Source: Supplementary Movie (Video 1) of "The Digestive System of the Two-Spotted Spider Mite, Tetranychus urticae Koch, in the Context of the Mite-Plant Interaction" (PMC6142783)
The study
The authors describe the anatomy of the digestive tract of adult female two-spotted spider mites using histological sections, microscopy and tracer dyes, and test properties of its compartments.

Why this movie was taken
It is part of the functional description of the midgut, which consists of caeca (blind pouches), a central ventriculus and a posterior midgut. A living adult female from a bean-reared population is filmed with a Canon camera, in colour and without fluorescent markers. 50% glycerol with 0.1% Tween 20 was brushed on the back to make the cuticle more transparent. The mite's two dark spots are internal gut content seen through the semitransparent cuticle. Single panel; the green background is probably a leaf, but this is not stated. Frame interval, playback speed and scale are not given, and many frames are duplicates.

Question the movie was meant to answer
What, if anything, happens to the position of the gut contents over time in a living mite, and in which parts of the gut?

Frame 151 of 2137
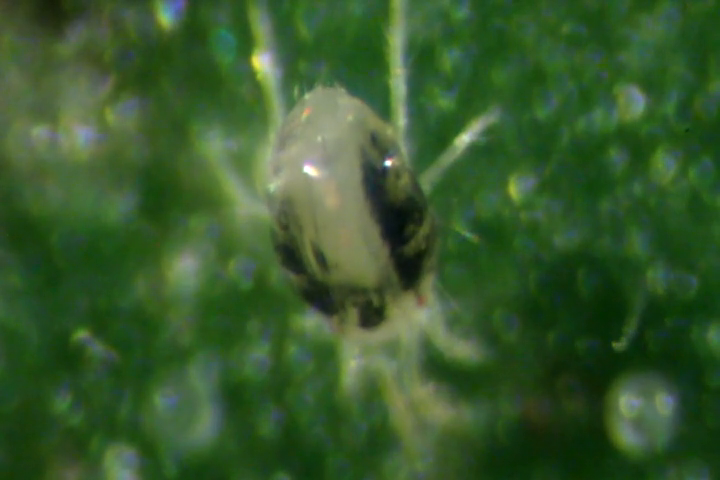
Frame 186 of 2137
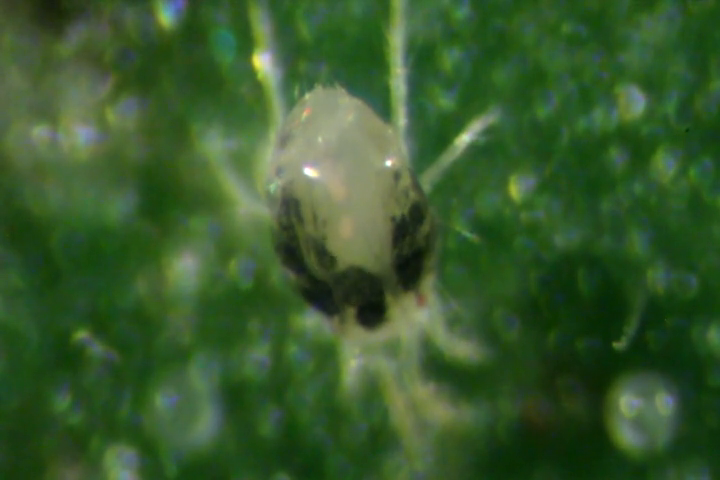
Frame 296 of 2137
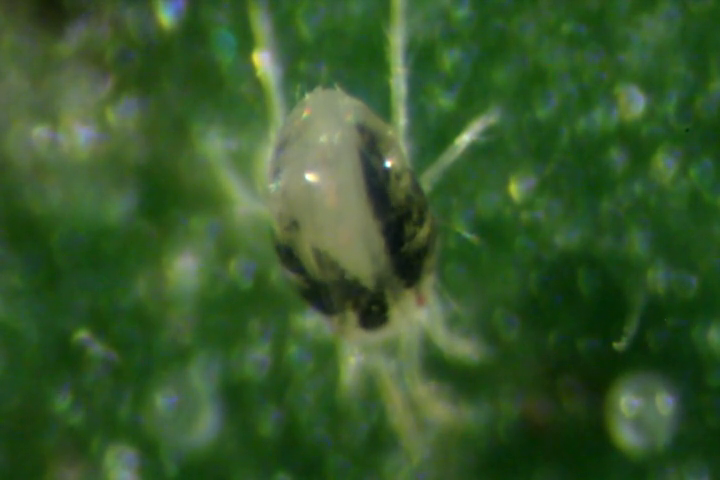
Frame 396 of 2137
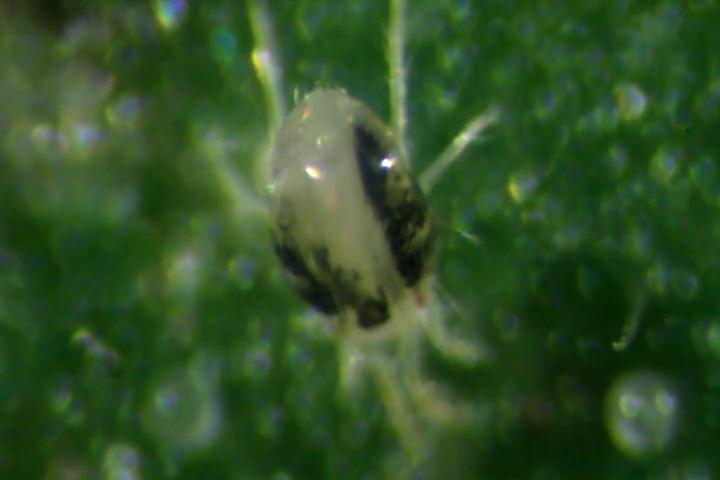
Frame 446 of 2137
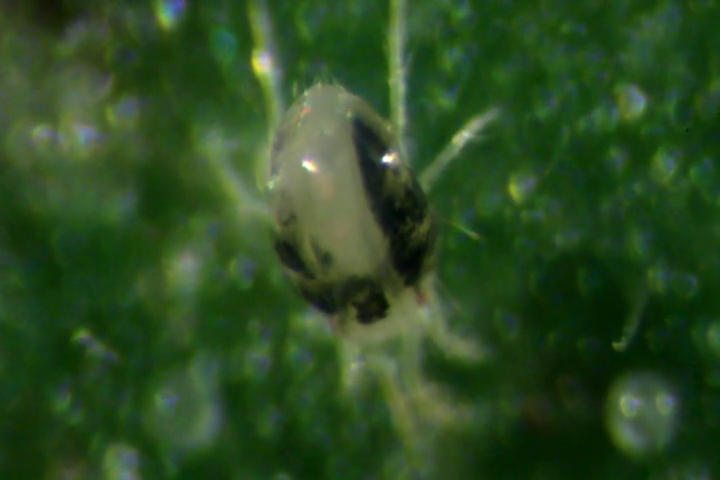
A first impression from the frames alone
Reversible exchange of contents between caeca through a ventricular front that works as a shared reservoir. Seen: between 151 and 184 the eye-side column fades while the front swells into a broad rounded patch and the opposite inner streaks darken; by 296 this is reversed. Similar sequences occur around 489-550, 711-811 and 1796-1892. Sometimes the front appears to return its load mainly to the same caecum (after 1526). Inference: the front both transmits and stores material, so food and any free cells are shared across sides rather than moved one way. Depth changes could contribute, but paired loss and gain makes this less likely.

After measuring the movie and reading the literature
Mite gut contents slosh between two side pouches
In the one living spider mite filmed, dark contents leave one side pouch of the gut as they appear in the other (15 of 16 events), through a front chamber that looks more like a passage than a store; the authors already describe this exchange.

A spider mite's midgut has two long caudal caeca joined at the front by the ventriculus. The first reader saw dark contents leave one caecum, swell the front, appear on the other side and return, and read the front as a shared reservoir.

No labelled particle or single cell could be followed across, so the decisive test is missing. What can be seen is strong pairing in this one mite. After body alignment the two caeca oppose each other, r = -0.72, beyond 1000 shifted controls, at five thresholds and in each third of the movie. Picking losses on one side only, 15 of 16 come with a gain on the other: 8 of 8 right losses (chance 4.1, p = 0.021) and 7 of 8 left losses (chance 4.6, p = 0.098, so the count in this direction is not significant, although mean gain is, p = 0.006). Close-ups and kymographs show a dark band sliding from right caecum through the front to the left, and back. Body roll, the main rival, is unlikely: a tracked eye and leg base hardly follow the signal.

The balance is loose. Gains range from -1.23 to 1.94 times the loss, and 5 of 16 exceed it. Depth changes therefore contribute, as area is not volume; midline pellets also shift with the signal. Lagged passage through the front was not cleanly ordered.

The reservoir reading fares worse. The front's rise is typically 0.2-0.3 of the loss, its signal fades sooner than the caeca's, and it peaks just before the right minimum in 5 of 7 cycles but later in 2. Brief holding does occur (509-541; about 2069), and one event (about 1497) may return mainly to the same side. 'Passage with brief holding' fits better.

The source paper already says of this movie that lumen moves from one caudal caecum to the other and that digestive cells pass through the ventriculus, a 'central hub', and credits dorsal muscles (Figure 3B; Image_5). The movie does not test the muscle cause. No opened figure plots motion. The nearest other opened work is tick caecal peristalsis ex vivo.

A possible front rhythm of about 50 frames is unreported but weak: band chosen afterwards, only in the left part of the front, one mite. The observation is sound and ordinary.

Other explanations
1. Body roll hides one caecum and exposes the other. Test: landmark tracking; eye and leg base are nearly uncorrelated with R-L, and regression leaves r = -0.71. Against it as main cause; about 0.04. Midline pellets do move with R-L (r up to 0.56 in size), so the soft posterior midgut is pushed or shifts in depth. My left-eye and outline-edge tracks were too noisy to use.
2. Depth changes inside each caecum, without crossing. For: 5 of 16 gains larger than the loss, one L loss with no R gain. Against: pairing, mean sizes above chance in both directions, moving band. About 0.07 as the whole explanation; very likely adds to the area changes.
3. Return to the same caecum through the front. Fits about 1497-1625 (1 of 8 R losses with very small L gain, ratio 0.25); not 149-300, 701-860 or 1777-1893, where L gains then gives back. Can coexist with exchange.
4. Lighting, focus, camera motion. Background shift about 0 except up to 2 px near frame 140; brightness is normalised; result holds in each third. Rejected.

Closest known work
Nearest: PMC6142783 (source, opened): the same exchange, same movie. Left as new: only numbers (pairing 15 of 16, front rise 0.2-0.3 of loss) and the evidence against a reservoir.
PMC11091117 (opened): kinin-induced peristaltic waves and lateral pulses of tick midgut caeca ex vivo; caecal motility, no side-to-side exchange in the passages read.
PMC9427735 (opened in part): spider mite caecal lumen and digestive cells after dsRNA feeding; dsRNA stays in caeca; no motion in passages read.
PMC2933646 (abstract only): Drosophila larval midgut peristalsis.
PMC5602048 (abstract only): gut content changes over hours to days in a predatory mite, from sections.

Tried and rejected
Ordered lagged transfer by derivative cross-correlation: right-posterior loss to right-front gain 0.44 at lag 0, left-front 0.21 at 32 frames, left-anterior 0.33 at 16, left-middle 0.26 at -16, left-posterior 0.25 at 0, so not ordered; L-F max 0.16. Change in F explained by changes in R and L: R2 only 0.13. Strict conservation: not met event by event. L-to-R pairing count: p = 0.098. Regular slow cycle: not robust. Front half-widths (56-140 frames) do not separate storage from transit. Body roll, lighting and camera drift rejected as main cause. Left-eye and body-edge tracks unusable. Particle tracking not possible at this resolution.

